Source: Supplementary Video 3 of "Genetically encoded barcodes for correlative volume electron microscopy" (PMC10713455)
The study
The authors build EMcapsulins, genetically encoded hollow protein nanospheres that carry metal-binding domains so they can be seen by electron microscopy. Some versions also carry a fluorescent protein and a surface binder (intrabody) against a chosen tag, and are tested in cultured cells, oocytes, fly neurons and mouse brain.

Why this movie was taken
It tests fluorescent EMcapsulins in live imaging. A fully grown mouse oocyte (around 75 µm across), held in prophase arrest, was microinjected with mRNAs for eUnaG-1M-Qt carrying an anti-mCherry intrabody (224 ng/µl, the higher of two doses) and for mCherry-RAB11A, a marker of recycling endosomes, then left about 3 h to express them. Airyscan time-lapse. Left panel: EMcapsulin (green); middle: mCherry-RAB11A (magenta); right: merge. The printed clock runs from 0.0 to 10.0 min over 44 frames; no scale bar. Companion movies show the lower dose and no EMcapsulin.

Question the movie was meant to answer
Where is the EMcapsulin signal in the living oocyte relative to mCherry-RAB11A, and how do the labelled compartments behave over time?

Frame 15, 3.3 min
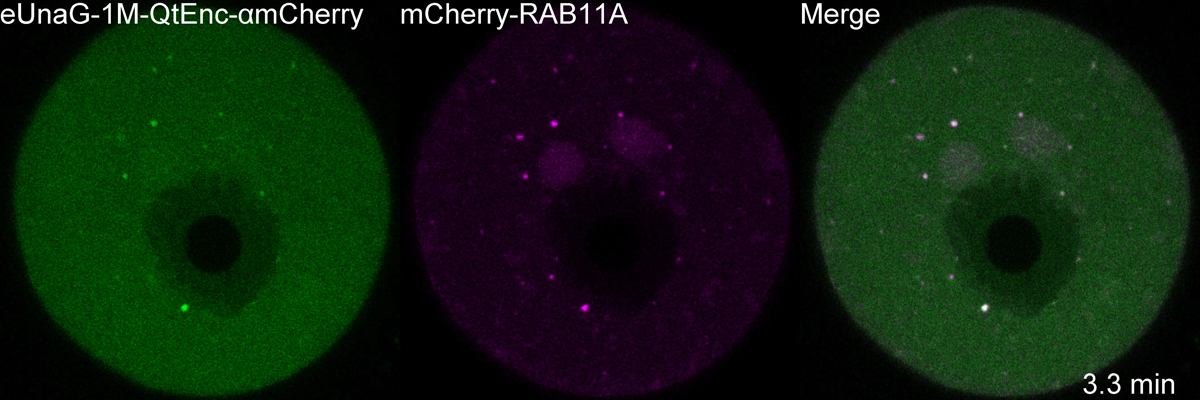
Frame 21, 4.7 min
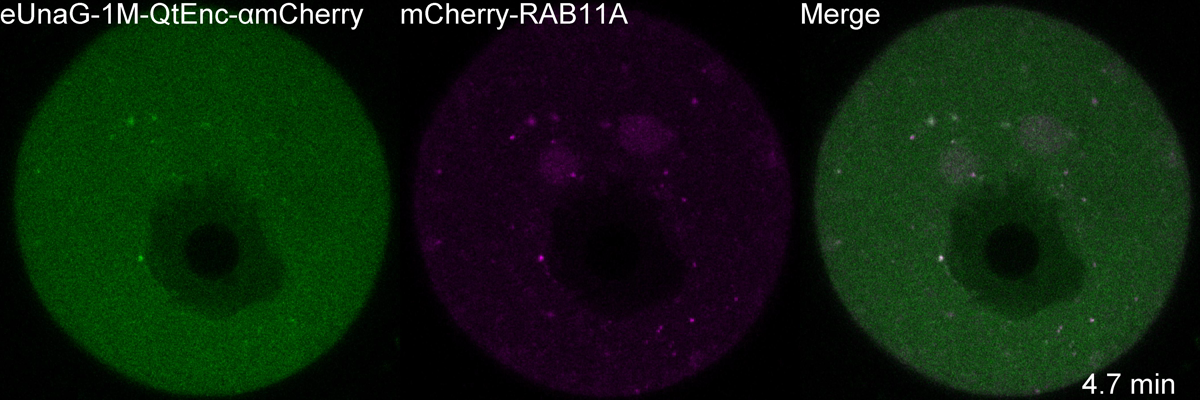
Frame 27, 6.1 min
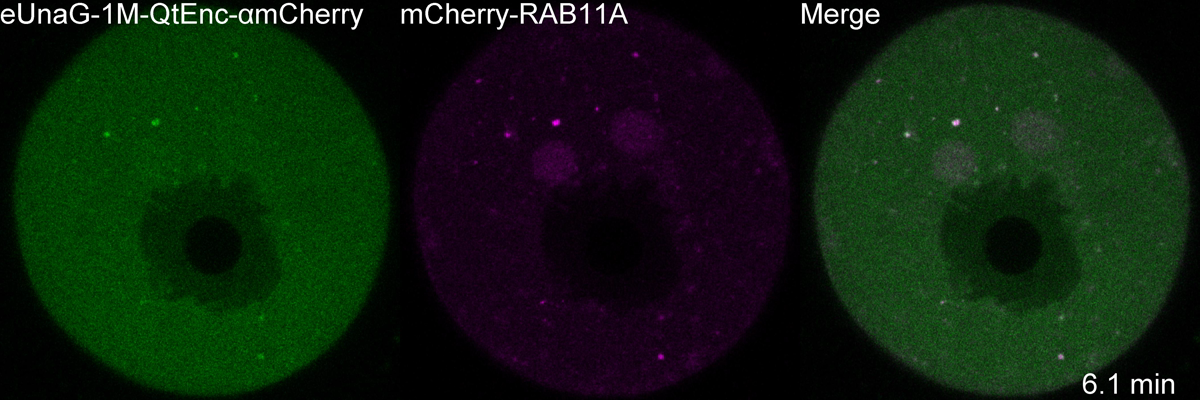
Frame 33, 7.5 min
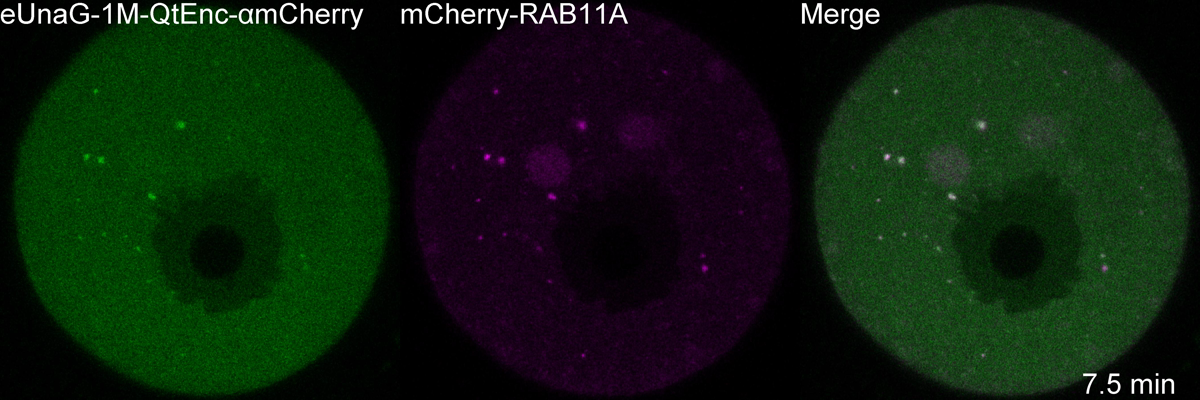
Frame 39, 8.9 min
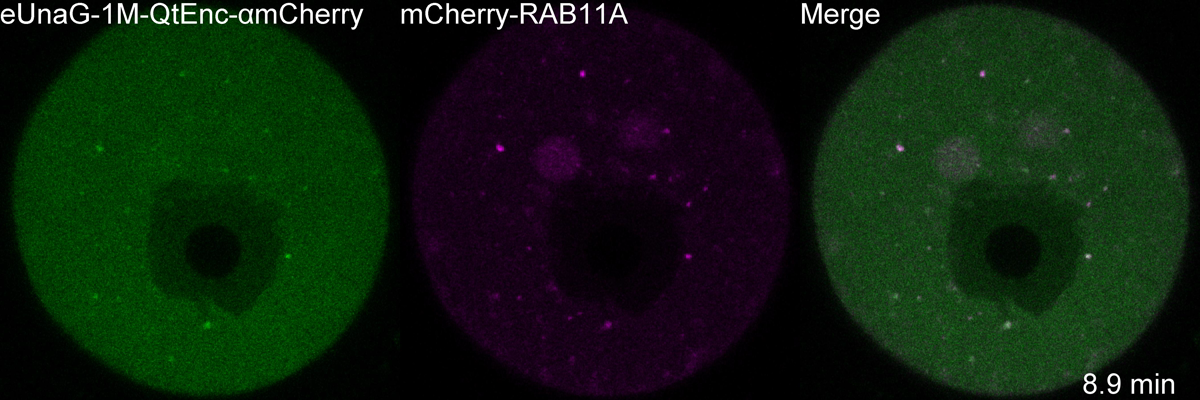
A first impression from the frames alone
One small site holds a double-labelled RAB11A body in almost every displayed frame for over 3 minutes. Seen in frames: from 2.8 to 6.3 min (frames 13-28), nearly every displayed frame has a punctum or diffuse double-labelled spot within a region I estimate by eye at about 4 by 2 µm. It alternates between compact and bright (3.3, 5.8-6.3 min) and dim and diffuse (4.7-5.6 min). Signal continues close by from 6.5 min and then shifts towards the gap. Puncta are also present a few µm away from 0.0 min. The notes followed only the 4.9-6.1 min part and concluded that local recurrence fades to chance by 2.5-4 min, so this site may be an exception hidden in the average. Inference: one large endosome held on a soft tether and bobbing through focus, or an actin node or zone-associated docking site with changing occupants. A second double-labelled body only a few µm away at 4.0-4.7 min makes identity swaps possible.

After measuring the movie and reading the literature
Labelled endosome lingers at one spot, then leaves
In one living mouse egg cell, a patch about 4 by 2 micrometres held a labelled recycling endosome in nearly every frame for over three minutes; this may be one large endosome jiggling in and out of focus, but a change of occupant part-way cannot be ruled out, and similar lingering bodies occur in the other movies.

What could not be tested comes first. Whether one endosome or several occupied this site needs volume imaging or photo-marking, and a tether needs labelled actin; the movie has one plane and two channels. The linking test that could be run is mixed.

The observation holds. In one oocyte, a RAB11A spot with EMcapsulin co-signal lies in a 4.15 by 1.91 µm area in 16 of 16 frames from 2.8 to 6.3 min. A fixed 4 x 2 µm box is filled in 14 of 16; random rotations of the detections reach at most 9. Among bright spots the site stands out, 14 of 16 against 6 at equal distance from the nucleus, but counting all spots another place reaches 12 of 16 and one has a longer unbroken run.

The simplest reading is one large endosome jostling through focus and then leaving. Its diffuse phases in frames 23-25 are broad in both channels and followed by full recovery, and bright detections alone link into one track at gates near 4 µm. Against this, when fainter spots are included, 12 of 12 linkings with gates of 2-4 µm hand over to a small neighbour at frame 23-24; the spot jumps 2.8 µm out and 3.7 µm back at frames 26-28; frames 19-20 dim without broadening; and the colour ratio does not identify the body. I put one body at 60% and changing occupants at about 35%.

Docking on the RAB11A-rich zone is unlikely: displacement relative to the zone is larger at 8 of 8 lags. Confinement is borderline, p = 0.05 without correction for choosing the site; similar ratios occur in the other movies, although not in the three long tracks of this one.

Four of four companion movies have places that stay occupied beyond the null, in two cases mostly edge patches. There, 28 of 41 mobile long tracks alternate between bright-narrow and dim-broad, 13 of them in the two movies without EMcapsulin, so the label is not required. These tracks may contain swaps too.

The source paper pools endosome size and speed in Supplementary Fig. 4 but gives no residence or site map. The nearest paper opened, PMC5187413, already describes Rab11a vesicles as myosin Vb-driven and often forming actin nodes; PMC7054987 models their persistent random motion. What is left is one 3.5 min residence in one oocyte: real, probably ordinary, mechanism untested.

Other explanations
1. Changing occupants (about 35%). For: linking hands over at frame 23-24 in 12/12 settings that include fainter spots; jumps at 26-28; a neighbour within 4 µm in frames 22 and 23 and a bright second body within 8 µm in frames 15-19 and 21; step-to-spread ratio 1.31, where independent positions expect 2 and free diffusion about 0.46. Against: the handover spot is small and compact while the site spot in 23-25 is broad; the bright-only linking keeps one track.
2. Docking on the RAB11A-rich zone (about 5%). Against: zone centre drifts left (x about 163 to 148) while the body ends to the right; displacement is larger in the zone's frame at 8/8 lags tested.
3. Temporary actin node or soft tether, compatible with 1 or the best reading (about 15%). For: negative lag-1 step correlations (-0.24, -0.51) and the MSD plateau. Against: the body leaves. Actin was not imaged.
4. Chance crossing by unrelated vesicles at random: not reached in 0/40 rotations of either null. The null does not test organised traffic through the site.
5. Display, bleaching or repeated frames: no repeats; both channels agree in 16/16 frames 13-28.
6. EMcapsulin cross-linking: not needed; long tracks occur without it and pooled volumes do not change with dose. One oocyte per condition cannot exclude an effect here.

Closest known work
Nearest: PMC5187413 (opened). Same: live mouse oocytes, Rab11a vesicles tracked as 900 nm spots, driven by myosin Vb and often forming nodes of the cytoplasmic actin network. Differs: fast imaging of transport, no single-site residence of minutes. Left as new: only a 3.5 min residence at one site in one oocyte, with unsettled identity.
PMC7054987 (opened): prophase-arrested mouse oocytes; actin-positive Rab11a vesicles of about 1 µm modelled as persistent random movers, with persistence lowest centrally. Predicts local jostling; no site occupancy.
PMC2533098 (opened): myosin Vb as dynamic tether of peripheral endosomes; HeLa-type work, analogy only.
PMC11913445 (opened): endosome-lysosome assemblies in mouse oocytes; relation to the zones untested.
Schuh 2011 is cited within these; not opened.

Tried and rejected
Permanent site: the body is gone from the region after about frame 28-30. Zone docking. Random chance occupancy. Whole-field focus jitter. Green/magenta ratio as fingerprint: does not discriminate. Single-track identity: depends on the brightness threshold. My first draft said green was present from frame 12; it starts at 13. First masks for the no-EMcapsulin movies were wrong, redone. A check returned nothing, replaced by a check.

